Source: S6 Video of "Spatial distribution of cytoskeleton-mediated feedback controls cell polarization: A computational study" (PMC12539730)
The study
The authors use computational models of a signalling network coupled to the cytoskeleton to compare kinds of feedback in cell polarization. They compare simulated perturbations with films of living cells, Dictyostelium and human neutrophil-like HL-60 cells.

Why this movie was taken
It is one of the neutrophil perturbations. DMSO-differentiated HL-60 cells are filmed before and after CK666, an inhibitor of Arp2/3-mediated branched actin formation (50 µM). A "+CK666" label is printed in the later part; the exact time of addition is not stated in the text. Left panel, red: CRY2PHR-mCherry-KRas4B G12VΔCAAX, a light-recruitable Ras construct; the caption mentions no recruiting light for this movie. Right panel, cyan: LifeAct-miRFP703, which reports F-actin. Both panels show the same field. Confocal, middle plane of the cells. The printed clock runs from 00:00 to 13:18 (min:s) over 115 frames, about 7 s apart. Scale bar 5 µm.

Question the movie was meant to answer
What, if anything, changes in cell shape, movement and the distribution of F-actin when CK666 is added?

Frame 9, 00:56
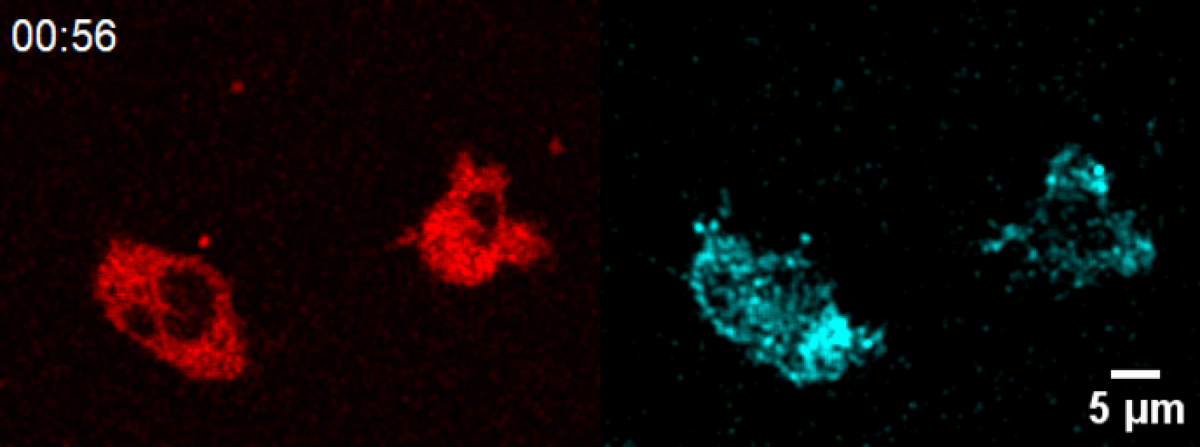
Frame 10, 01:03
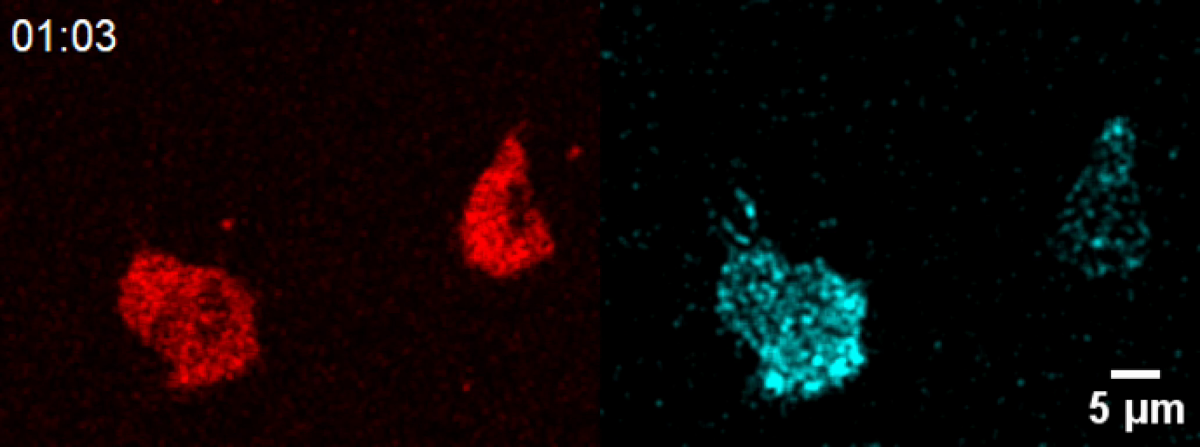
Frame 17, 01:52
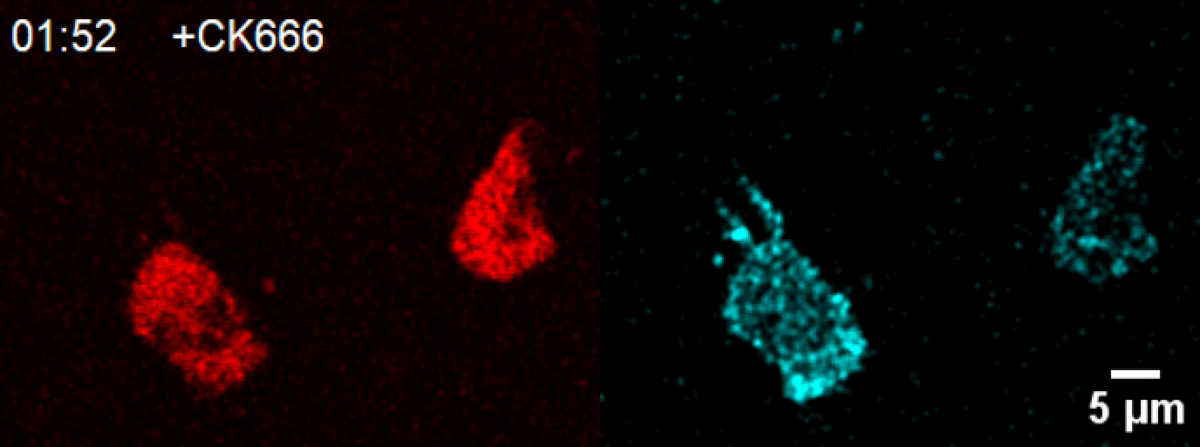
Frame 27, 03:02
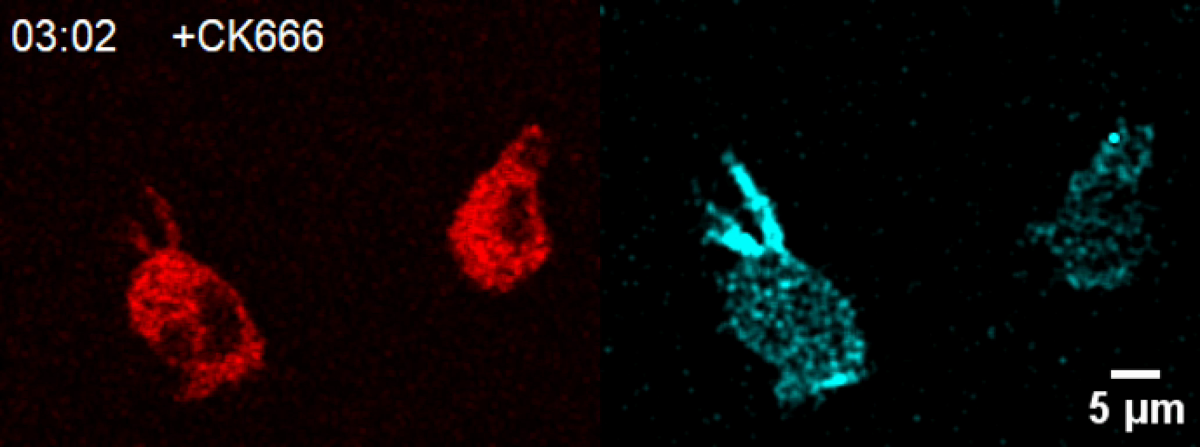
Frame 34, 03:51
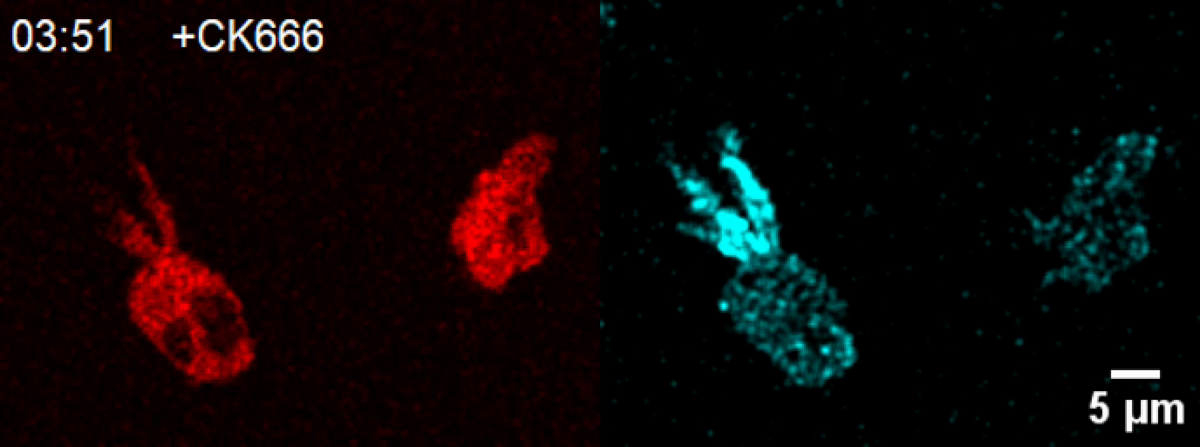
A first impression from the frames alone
The former rear stays a privileged process-forming site for minutes after the cell rounds. Short actin strands stand at the tail just before the CK666 label (00:56-01:03). After front, movement and elongation are lost, successive F-actin-rich processes still fade, shorten, bend and refill mainly from that same side of a nearly spherical cell until 13:18. Polarity of shape and migration is therefore lost while a positional memory of the rear seems to persist. A lasting RhoA/formin/septin domain, an adhesion remnant or a membrane reservoir could hold it, but all are inferences. Untreated cells in the study also carry rear processes, so the persistence is more notable than their presence.

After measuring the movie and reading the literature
Tail strands outlast rounding in one drugged cell
In one of two neutrophil-like cells filmed as a drug blocked branched actin, actin-filled strands stayed mostly on the former tail side after the cell stopped and rounded up, but they are mainly two long-lasting flexible strands, so an active memory of the rear is not shown.

The decisive tests come first: no rear marker, 3D stack, washout, vehicle control or second CK666 movie exists here, so cause and generality cannot be tested. What is seen is a rear-side bias in 1 of 2 cells.

Before the drug the larger cell crawls to the lower right at about 8 um/min with a bright actin front. Thin strands stand on its tail by frames 9-11. The front dims, the tail bundle grows and brightens to about frame 46, and the body rounds and stops: aspect ratio 1.07-1.24 at sampled frames 71-115, net shift 0.66 um over frames 60-115.

In frames 56-115 the strand bases have a mean angle of 124 deg against a former rear of 143 deg; 89% of peaks lie within 60 deg of the rear. One strand sweeps round the lower left, and one of uncertain owner touches the bottom.

A site that keeps forming new processes is not shown. The record is mainly two long tracks, one near 137 deg and one wandering from 77 to 127 deg. The only re-formation-like event is the second strand's collapse and return at frames 87-90, 25-30 deg away. Fading and refilling occur in red as well as cyan (r = 0.77 and 0.67), which fits changing volume or focus but does not exclude real refilling. The first strand is joined to a neighbour at frames 86-92 and swings away when released.

The smaller cell speaks against a rear rule: only 1 of its 3 process groups is on its rear side, on a rough axis.

Under latrunculin B, 2 of 3 measured cells keep signal in their earlier strand sector (11 of 12 and 10 of 12 sampled frames); the third is ambiguous. A mark of that side can thus last with actin assembly blocked. But one signal may be detached debris, the other cell is cut by the image edge with competing sectors, and both tails were judged by shape.

The best reading, inferred at about 65%, is that existing tail strands stay rooted as the body rounds in place, after an early gain of actin at the tail. The paper states the rear gain, and Fig 7C shows strands on the round cell at +490 s. The nearest opened work describes long tubular protrusions and poor adhesion in CK-666-treated HL-60 cells; lasting rear identity is also known. New here are only base angles for one cell.

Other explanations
(1) Active rear domain (RhoA/myosin/ERM/formin) that keeps making processes: about 20%. FOR: early tail enlargement, B's return at frames 89-90. AGAINST: at most 1 re-formation, drifting bases, 2 of 3 groups of the second cell on its former front side. Untested: no rear marker.
(2) Focal-plane selection: about 10% as the main cause. FOR: strands enter and leave the plane (frames 46-61), only the middle plane was imaged, red and cyan fade together. AGAINST: two roots stay in plane on one side for most of 7 min. Needs 3D; cannot be run.
(3) Neighbour bridge or flow orients the strands: about 5%. FOR: A bridged at frames 86-92, a strand touching from below. AGAINST: B is unbridged, and tail strands predate the contact.
(4) Ordinary, not drug-specific tail strands: compatible with the best explanation; they are visible before latrunculin and in S4/S5. No vehicle control was filmed.

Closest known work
Nearest: PMC5614560 (opened, passages; 2017): CK-666-treated HL-60 cells lose lamellar pseudopods, form long tubular protrusions and adhere far less to fibronectin. Same drug, cell type and kind of process; differs in 3D collagen and in not asking whether bases stay at the former rear.
PMC12539730 (opened; source): the same cell; rear enlarges and brightens; no base angles.
PMC8595366 (opened, passages; 2021): HL-60 rear refractory through myosin II/RhoA; cites Prentice-Mott 2016 (not found in PMC, not opened) for directional memory tied to ERM/moesin. Same idea of a lasting rear; differs in using receptor input, not CK666 or strands.
PMC6805013 (opened, passages; 2019): ARP2-null HL-60 do not make the finger-like protrusions of WAVE-null cells; genetic loss, chemoattractant. This partly speaks against Arp2/3-free process making.
PMC3808352, PMC9630475 (search abstracts only): uropod retraction defects.
Left as new: only base-angle numbers for one cell, n = 1.

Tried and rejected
Red-only segmentation caught only part of the body in many frames; rejected. The red+cyan mask includes the tail bundle at frames 26-46, so aspect ratio there is not used. A first version of that script gave no output. A fixed circle was used for the base angles of a check. Treating 111 peaks as independent was rejected, so no p-value. The latrunculin 'top' cell gave scattered sectors and counts as ambiguous, not as support. My first wording 'dim remnants' for both latrunculin cells was wrong: only the 'right' cell is dim. pcbi.1013036.e021.jpg is an equation glyph; Fig 7 was seen as g007. Not run: body-rotation tracking, strand counts in S4/S5.

